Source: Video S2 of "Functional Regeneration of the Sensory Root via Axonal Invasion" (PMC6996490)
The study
The authors use a focused laser to cut the central axon of a single dorsal root ganglion (DRG) neuron outside the spinal cord in living, anaesthetised 3-day-old zebrafish larvae, as a model of root avulsion. They film the axon and its actin afterwards, under different drugs or transgenes.

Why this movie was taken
It most likely shows an injured animal kept in Taxol (paclitaxel, a microtubule stabiliser), for comparison with DMSO controls. Animals are Tg(sox10:gal4); Tg(uas:lifeact-gfp), so Lifeact-GFP labels actin in DRG and other sox10-expressing cells (shown in grey; brighter means more signal). Spinning-disk confocal projection, one panel, one image every 5 min; the printed clock runs from 5 to 600 min. No scale bar is visible. A red circle is drawn on the frames; its meaning is not stated.

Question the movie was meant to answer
How do the injured DRG axon and the actin in its growth cone behave over time under this treatment?

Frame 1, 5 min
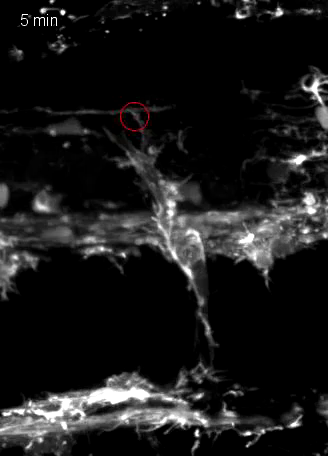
The dorsal root ganglion (DRG) neuron links body and spinal cord: its peripheral axon collects touch signals, and its central axon normally climbs dorsally, crosses the dorsal root entry zone and branches along the cord. Here the ganglion probably sits where a rounded cell outlined by Lifeact lies against the broad longitudinal band. A nerve descends from it ventrally, and actin-rich processes fan out dorsally. Because sox10 also drives the reporter in glia, some of this signal is probably satellite or Schwann cells. The branched, multipolar cells farther along the cord are probably oligodendrocyte-lineage cells.

Cutting the central axon mimics root avulsion. Regrowth requires a new growth cone, in which actin drives protrusion and invasion while microtubules carry cargo and support advance. In uninjured pioneer DRG axons, paclitaxel prolongs the actin concentrates that precede cord entry (PMC6362287). If this animal is in Taxol, the movie tests whether the same holds after injury.

The system is filmed some unstated time after the cut; the clock counts from the first image. Within the circle, a faint short process meets a thin longitudinal fibre, perhaps the entry zone or distal stump. A still fainter strand joins that process to the dorsal fan below, so the ganglion may already reach it. Overlap prevents me from identifying the cut end. No concentrated actin focus marks an invading growth cone yet.

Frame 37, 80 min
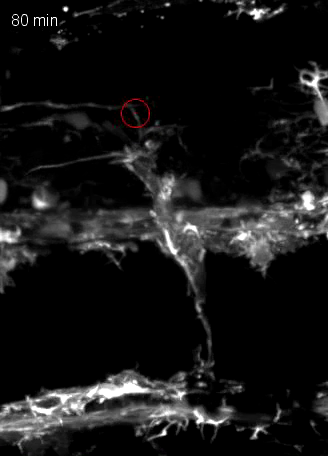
The dorsal end of the ganglion's processes is being rebuilt. The oblique tips that reached toward the longitudinal fibre persist to about 40 min, then withdraw or lose actin. From about 35 min, a short side process at the same end lengthens steadily into a long, thin, nearly straight fibre running along the cord. It carries a small actin-rich swelling at its tip at 45-55 min, as a growth cone would, then thins and loses it. This could be the injured DRG axon regrowing, or a branch of it; a glial process is also possible. A projection cannot show whether it lies inside the cord or along its surface, so re-entry is not established.

Inside the circle, the short process stays joined to the ganglion's stalk by a faint strand, and it brightens briefly at about 45-50 min and again from 75 min. This makes it a second candidate for the axon tip, with actin that comes and goes rather than building a focus. The longitudinal fibre beyond it has faded on one side while persisting on the other. That would suit loss of a severed distal branch, though focus drift could contribute.

Ventrally, the nerve's fine strands separate and come together again near their target, suggesting ordinary remodelling rather than an injury response.

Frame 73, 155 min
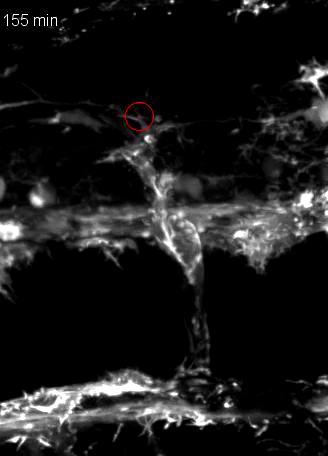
The dorsal end of the ganglion's processes abandons its longest outgrowth, so my earlier suggestion of axon regrowth there needs tempering: this was transient exploration, not sustained extension. The fibre along the cord holds its length to about 90 min, then shortens steadily from about 95-100 min, becoming thicker and brighter as it does, until a short, broad, actin-rich protrusion remains by 155 min. Actomyosin contraction probably drives this, gathering membrane and actin toward the base. If Taxol is present, stabilised microtubules did not prevent the withdrawal.

Nearer the longitudinal fibre, the short process in the circle is brightest at about 85-90 min and fades by about 130 min. A differently angled process then appears and is forked by 155 min. This suggests loss of one tip and renewed probing by another, and the circle seems to follow that tip.

Just ventral to it, a small ring-like structure beside the stalk doubles its Lifeact signal over the first 155 min, more on one side than the other, but keeps its hollow centre throughout. A ring with a dim centre suits a swollen stump, a membrane-bound fragment or an actin cup around one better than a solid invasive focus. Cord entry is still not shown.

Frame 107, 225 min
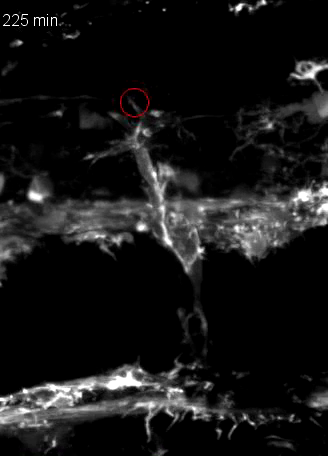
The ganglion's dorsal processes turn from scattered probing toward a more directed dorsal reach. Within the circle, the forked tip simplifies and nearly disappears by 175 min. A single straight, oblique process then forms by about 195-200 min and persists to 225 min, pointing toward the longitudinal fibre. The stalk's dorsal end narrows into a point beneath it, and a thin link joins the two by 205-215 min, so the process probably belongs to the ganglion. This would suit a regrowing axon keeping one actin-supported protrusion and discarding others, but a glial process remains possible. The tip stays faint and gains little ground, so there is still no sign of an invasive actin core there or of cord entry.

An actin focus does build nearby: a small spot beside the tip, on the side away from the long side process and faint since about 75 min, is clearly brighter by 195 min and stays in place. It shows that actin can concentrate at this level away from the circled tip.

The ring just ventral to the tip dims abruptly after 155 min and recovers only partly, which suits a stump or fragment. The shortened side process extends again modestly, so its withdrawal was not final.

Ventrally, a separate strand beside the nerve becomes bridged to it, forming a loop, probably through glial or axonal remodelling.

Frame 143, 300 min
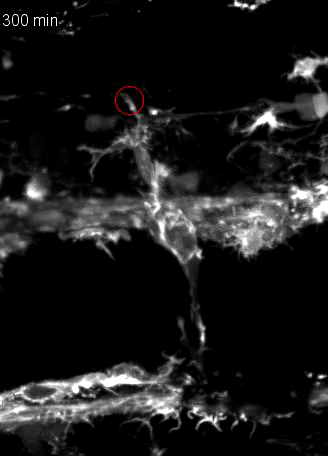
The circled dorsal process now gathers actin as an invading growth cone is expected to. It stays thin and faint to about 260 min, concentrates Lifeact from about 270 min into a compact focus that peaks near 285-290 min, and dims to roughly 60% by 300 min as some signal extends along the shaft. Actin probably assembled locally and then spread, making this a better candidate than the earlier ring. The tip gains little ground, and neither axonal identity nor cord entry is established.

The focus is not the only one here. The fixed spot beside the tip strengthens first, is already bright by 235-255 min and remains so at 300 min. Its owner is unknown, so an actin focus at this level is not by itself a mark of the invading axon.

Just below, the stalk's end sprouts short spikes while its side process lengthens, curves ventrally and forks, so exploration continues alongside the dorsal reach. The Lifeact rim around the ganglion's rounded cell, present in patches earlier, becomes more complete, perhaps in enveloping satellite glia.

In the cord, a probable oligodendrocyte-lineage cell concentrates actin at the end of a broad process, which becomes a bright, star-shaped, branching hub; no link to the injury is shown. The ventral nerve loop narrows and reopens, so its bridging was temporary.

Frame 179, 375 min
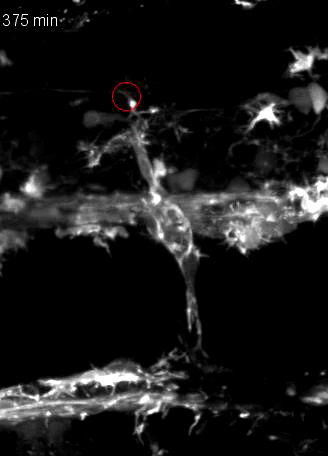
The dorsal process now holds its actin focus instead of losing it. Lifeact recovers from its 300 min dip to a compact spot by 310 min, is strongest at about 320-375 min, and is still there at 375 min. Because the signal never fell to its earlier level in between, this is probably one concentration that wavered, not a second attempt. The focus stays almost in place, while from about 350 min a thin, faint process, briefly forked, curves beyond it toward the longitudinal fibre. If this is the injured axon, stationary actin with an extension ahead of it is what an invasive growth cone should show: branched actin probably pushes at one point in the boundary. Crossing into the cord is suggested, not proven. A stalled swelling remains possible, and the equally fixed focus beside the tip, bright through most of this interval, shows that persistence alone does not identify an invading axon.

Nearby exploration declines: the stalk's spikes thin out, and the side process shortens into a tangled tip. A long thin process along the cord, between the stalk and the oligodendrocyte-lineage cell, fades from about 350 min, probably routine retraction. The ventral strand beside the nerve also fades, so the loop opens.

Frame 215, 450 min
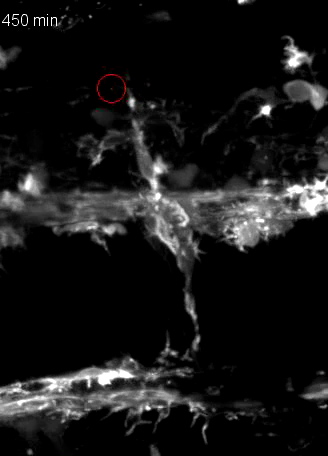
The dorsal process keeps its stationary actin focus and begins to send a fine extension away along the cord. The focus weakens near 385 min, partly with a softer image overall, and again at about 415-420 min, but recovers each time and is still strong and in place at 450 min, slightly taller than before. The boundary phase has therefore not ended. Meanwhile the thin process beyond it bends over: by 430-440 min a faint, short stretch in the circle runs along the cord, and from then on the circle moves away from the focus in that direction. If the circle tracks the growth cone, the axon may have entered and turned while actin still marks the crossing point. The stretch is barely above background and no bright tip leads it by 450 min, so this is a guess.

On the opposite side, a thin fibre extends along the cord by about 390-410 min and withdraws by 435 min, another transient exploration.

In the oligodendrocyte-lineage cell, the bright actin-rich hub becomes smaller and compact while a long oblique process lengthens from the same broad shaft, as if one branch grows while another gathers in. The nerve's ventral strands draw together, probably through ordinary remodelling.

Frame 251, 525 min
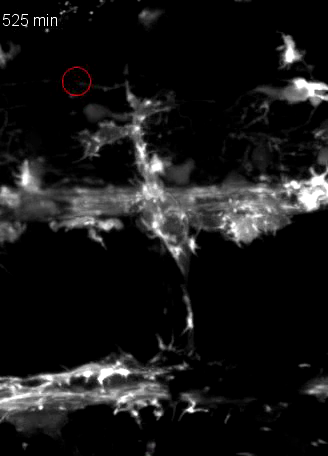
The dorsal process now gives its best evidence so far of turning along the cord. Its actin focus stays bright until about 510 min, but from about 465 min it stretches into a pointed dorsal spike, and only from about 515 min does it drop to roughly 60%. A short stub leaves the spike along the cord at about 470 min. From about 490 min a thin fibre segment with a small bead lies farther out, and by 515-525 min a nearly continuous fibre runs from the spike into the circle. The circle's path is not smooth: it moves out to about 480 min, falls back toward the stalk by 495 min, then moves out again. This would suit a tip that retracts once and re-extends. If this is the injured axon, the loss of the focus as the fibre extends fits a switch from stationary pushing to extension with little actin; uninjured pioneer axons likewise disperse their concentrate after entry (PMC6362287). The projection still leaves entry unproven.

On the opposite side, another fibre extends by 475-485 min and largely fades by 525 min, so unproductive probing continues.

The oligodendrocyte-lineage cell's body brightens strongly from about 460 min. Its compact hub, joined to it by a short stalk, loosens into a fine, branched tuft.

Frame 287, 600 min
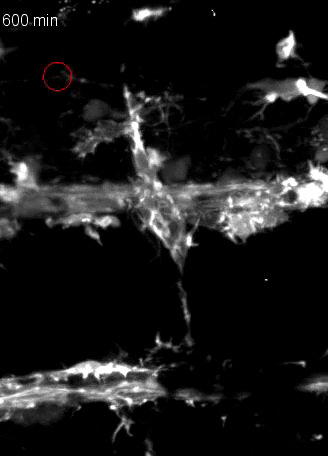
The process along the cord advances, then stops and gathers actin at its far end. From about 550 min its outer part brightens, and by 560-570 min Lifeact forms a bead about where the faint leading stretch lay at 525 min. The bead then holds its place to 600 min, with a short, faint fan ahead of it at the circle's edge. The circle also stops advancing after about 580 min. If this is the injured axon, the fan is probably its growth cone exploring from a paused tip, with little actin left in the shaft. At the same time the fibre's link to the stalk disappears from about 555 min and stays unseen, so the shaft may only have lost its Lifeact signal, or the outer part may be detached or belong to another cell. A stationary focus, its dispersal and then a filopodial tip is the order seen in pioneer axons entering the cord (PMC6362287), which supports re-entry here. Continuity, axonal identity and depth within the cord remain unproven, as does any Taxol effect without a control.

On the opposite side, the stalk's processes curl into a looping tangle without sustained advance, and the fixed actin focus beside the tip is bright again. The oligodendrocyte-lineage cell's process brightens from about 560 min and shortens by 600 min, probably ordinary exploration.

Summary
The DRG neuron relays touch from the body to the spinal cord. After its central axon is cut, re-entry requires a growth cone that can push through the cord boundary. Here the ganglion's dorsal processes first explored: a long side process extended from about 35 min and withdrew from about 95-100 min, while a faint dorsal tip brightened only briefly and was lost by 130 min. A directed dorsal process formed by about 200 min. Lifeact gathered in it from about 270 min and stayed as a nearly stationary focus until about 510 min, dipping at 300, 385 and 420 min and strongest at 320-375 min. A faint extension bent along the cord by 430-440 min. The focus stretched into a spike from about 465 min and dimmed from 515 min, as a thin fibre came to run from the stalk along the cord. By 560-570 min an actin bead, later with a faint fan, marked the fibre's far end, which then paused; its link to the stalk was no longer visible. The simplest reading is local actin-driven pushing, then boundary crossing and low-actin extension; glial processes could mimic parts of this. Side branches made no sustained advance, and oligodendrocyte-lineage cells kept remodelling.

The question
The movie answers this partly. The probable regrowing axon explores, holds one long-lived actin focus of about four hours, then seems to turn along the cord, suggesting successful re-entry. The key evidence is the process at 200-225 min, the focus at 270-510 min, the fibre at 515-525 min, and the bead and fan at 560-600 min. The red circle probably follows the tip; from about 430 min it moves far more along the cord than the tissue drifts, with one retreat at 480-495 min, but it is an annotation, not independent proof. A second fixed actin focus beside the tip appeared earlier and lasted to the end, so a persistent focus alone does not identify an invading axon. In two other movies of the study, whose treatments I could not confirm, circled tips also gather actin, with more interruptions and without a fibre along the cord. Axonal identity, fibre continuity and depth remain uncertain. Paclitaxel lengthened actin concentrates in uninjured pioneer axons (PMC6362287), so a long focus fits Taxol; without an identified DMSO control, the movie cannot show that Taxol caused it.

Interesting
1. The focus wavers but recovers for about four hours, and the fibre extends fully only as it dims. Invasion may need actin assembly to persist until the boundary weakens enough. Confidence is low to moderate. Film many animals with a neuron-specific actin reporter and a boundary marker, and relate focus duration to crossing.

2. Side processes curl into tangles while the dorsal stalk becomes straighter and brighter by 600 min. One successful branch may draw resources from its competitors, or glia may be organising around the axon. The change is clear; its cause is a guess. Label neurons and glia separately, and ablate the leading tip to see whether side branches recover.

3. The nerve below the ganglion begins mainly as one strand, opens into separate strands and a loop at about 155-375 min, and is one strand again from about 410 min. Central injury might briefly loosen the peripheral axon or its glia, but normal development or focus change could explain it. Confidence is low. Compare uninjured siblings and neighbouring ganglia using two-colour, full-depth imaging.

